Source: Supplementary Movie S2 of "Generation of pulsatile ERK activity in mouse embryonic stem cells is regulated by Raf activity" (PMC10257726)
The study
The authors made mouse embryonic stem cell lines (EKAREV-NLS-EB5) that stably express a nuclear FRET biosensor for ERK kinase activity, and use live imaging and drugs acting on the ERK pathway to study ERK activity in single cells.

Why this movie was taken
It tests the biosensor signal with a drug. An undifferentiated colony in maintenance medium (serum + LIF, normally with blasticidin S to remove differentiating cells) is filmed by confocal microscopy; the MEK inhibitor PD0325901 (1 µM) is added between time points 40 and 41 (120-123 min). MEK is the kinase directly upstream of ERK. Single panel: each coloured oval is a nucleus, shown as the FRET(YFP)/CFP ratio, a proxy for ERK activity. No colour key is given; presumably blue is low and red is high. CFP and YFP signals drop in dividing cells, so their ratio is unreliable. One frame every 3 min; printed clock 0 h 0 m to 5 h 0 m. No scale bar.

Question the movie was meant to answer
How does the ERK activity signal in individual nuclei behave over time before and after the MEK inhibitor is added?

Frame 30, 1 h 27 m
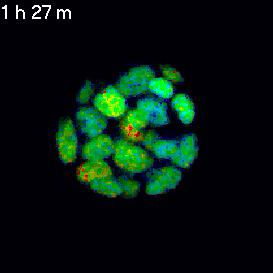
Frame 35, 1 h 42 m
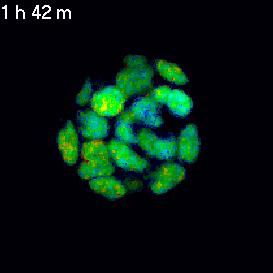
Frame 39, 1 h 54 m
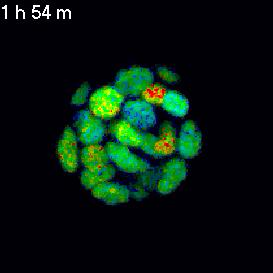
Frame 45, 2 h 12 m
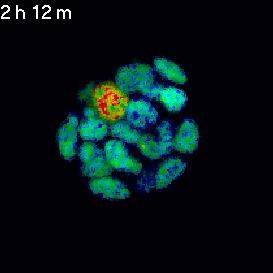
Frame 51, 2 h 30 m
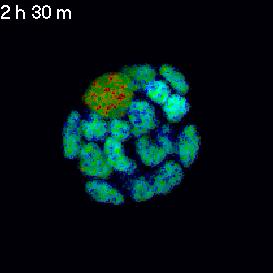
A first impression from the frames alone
The colony's ratio seems to rise together at 2 h 0 m, just before the shared fall after MEK inhibitor. Seen in frames: between 1 h 54 m and 2 h 0 m many non-pulsing nuclei move to a higher ratio, including the right-margin daughter and right-margin nucleus, which were low at 1 h 54 m. By 2 h 6 m they have all fallen. My notes treated this period as independent pulses ending. Inference: a shared rise could be a brief ERK response to handling before drug addition (temperature, fluid motion, medium disturbance), a focus or optical change, or chance. It matters because the size of the drug-induced fall, and the third later regained, are measured from a baseline that may have been briefly raised. The sheet shows only a few time points here, so confidence is moderate.

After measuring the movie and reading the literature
No colony-wide ERK rise before drug
Just before the ERK signal falls under the MEK inhibitor, 6 of 16 measured nuclei rise and 5 fall, so a few cells change but the colony as a whole does not rise and the drug effect was not inflated.

Not testable first: the raw CFP and YFP images, a mock addition, and supplements S1E and S7C are unavailable, so causes remain untested.

The first reader compared 1 h 54 m with 2 h 0 m and thought nearly all nuclei rose together in ERK signal just before the fall caused by the MEK inhibitor. If so, the drug effect would be measured from a raised baseline.

I converted colour to an approximate ratio in every frame. The colony median is 0.932, 0.931 and 0.928 at 1 h 54 m, 1 h 57 m and 2 h 0 m; the last ranks 20th of 41 pre-drug frames. With pulsing areas masked, quiet pixels change by only +0.001 over those six minutes, against ordinary variation of 0.011. Adding a rise of 0.05 to the real frame gave a median more than three standard deviations out; 0.03 gave 2.4; 0.02 would be missed.

Of 16 tracked nuclei, 6 rose and 5 fell; six minutes earlier 10 rose and 3 fell. Among the reader's examples, the right-margin daughter rose sharply (0.88 to 1.05), the right-margin nucleus slightly, the upper-left inner one did not, and the lower-right one fell. A thin top-right nucleus also rose, as four nuclei left the red. That exchange, with frame 40 missing from the reader's sheet, makes frame 41 look evenly green-yellow.

Some measurements lean the other way. In the final three-minute step, 5 of 10 quiet nuclei rose and 3 fell, median +0.021, although quiet pixels gave +0.003. In the Raf-inhibitor movie the signal drifts up around the addition and one of three colonies rises clearly just after it; that drug raises ERK, so handling cannot be separated. The FGF4 movie shows no rise.

The paper plots a MEK-inhibitor experiment: a flat band to time 0, one or two isolated spikes there, similar ones earlier. The traces were detrended, and I cannot match them to nuclei. ERK pulses of about 6-10 minutes, differing between cells, are already described in these cells.

I conclude that there was no common rise above about 0.03-0.05 in this one colony. The likely cause of the few late risers is ordinary pulses cut short by the drug, which is inference. The baseline concern fails too: the drop is 0.14-0.16 and the fraction regained 0.23-0.25 whichever baseline is used. The shared fall (13 of 16 nuclei in the first step) is real and already reported.

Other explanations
1. Colony-wide handling-evoked rise: about 4%. For: +0.021 in ten quiet nuclei at 40->41; S4 whole-field z +1.7 (median) to +2.2 (p10, p25) at frame 40, +2.3 at 42; one S4 colony z 3-4 at 42-43. Against: flat quiet pixels here, none in S3, other two S4 colonies weak, and the S4 rise may be the Raf inhibitor itself.
2. Handling response in one or two cells: about 5%. For: timing of the right-margin daughter. Against: 2 of 16 nuclei, and comparable earlier spikes without addition.
3. Focus or optical change: about 1%. Nuclei move in opposite directions; brightness steady to within about 3%.
Timing caveat: T = 40-41 may mean movie frames 40-41 (1 h 57 m-2 h 0 m) or 120-123 min on the clock (frames 41-42). Under the first, frame 41 is just after addition. Neither reading shows a common rise.

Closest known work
Nearest: PMC8918804 (opened, passages): ERK pulses in mouse ESCs in serum + LIF, differing between cells, modal duration 6.33 min, pERK staining absent under MEK inhibitor. Same: brief independent pulses and MEK dependence. Differs: mainly a translocation sensor, and the passages read do not address frames before an addition. PMC10257726 (source, opened): same pulses, baseline fall and small synchronous groups. PMC5112504 (abstract only): stretch activates ERK in bladder lining, a mechanical precedent in other tissue. PMC6387119 (abstract only): ERK imaging review. Left as new: nothing.

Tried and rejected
Tests needed and run: common rise in colony median and lower percentiles, in tracked nuclei, in quiet pixels, with a real injected rise as control; brightness and drift; other movies. Tests needed that cannot be run: separate CFP and YFP, mock or vehicle addition, non-phosphorylatable sensor.
Baseline worry: drop 0.155, 0.142 or 0.156 and fraction regained 0.23, 0.25 or 0.23 with baseline from frames 1-38, 36-39 or 41 alone; this uses the masked whole colony, including the later dividing cell.
Limits: seeds placed by hand; the overlay shows circles inside the right nuclei at 38-41 but off centre in several (upper-left divider, crescent, thin nucleus, bottom), so single-nucleus values are approximate. Far upper-left nucleus was lost in the first tracking and omitted. My first submission misquoted the brightness of frames 39-41; corrected here.

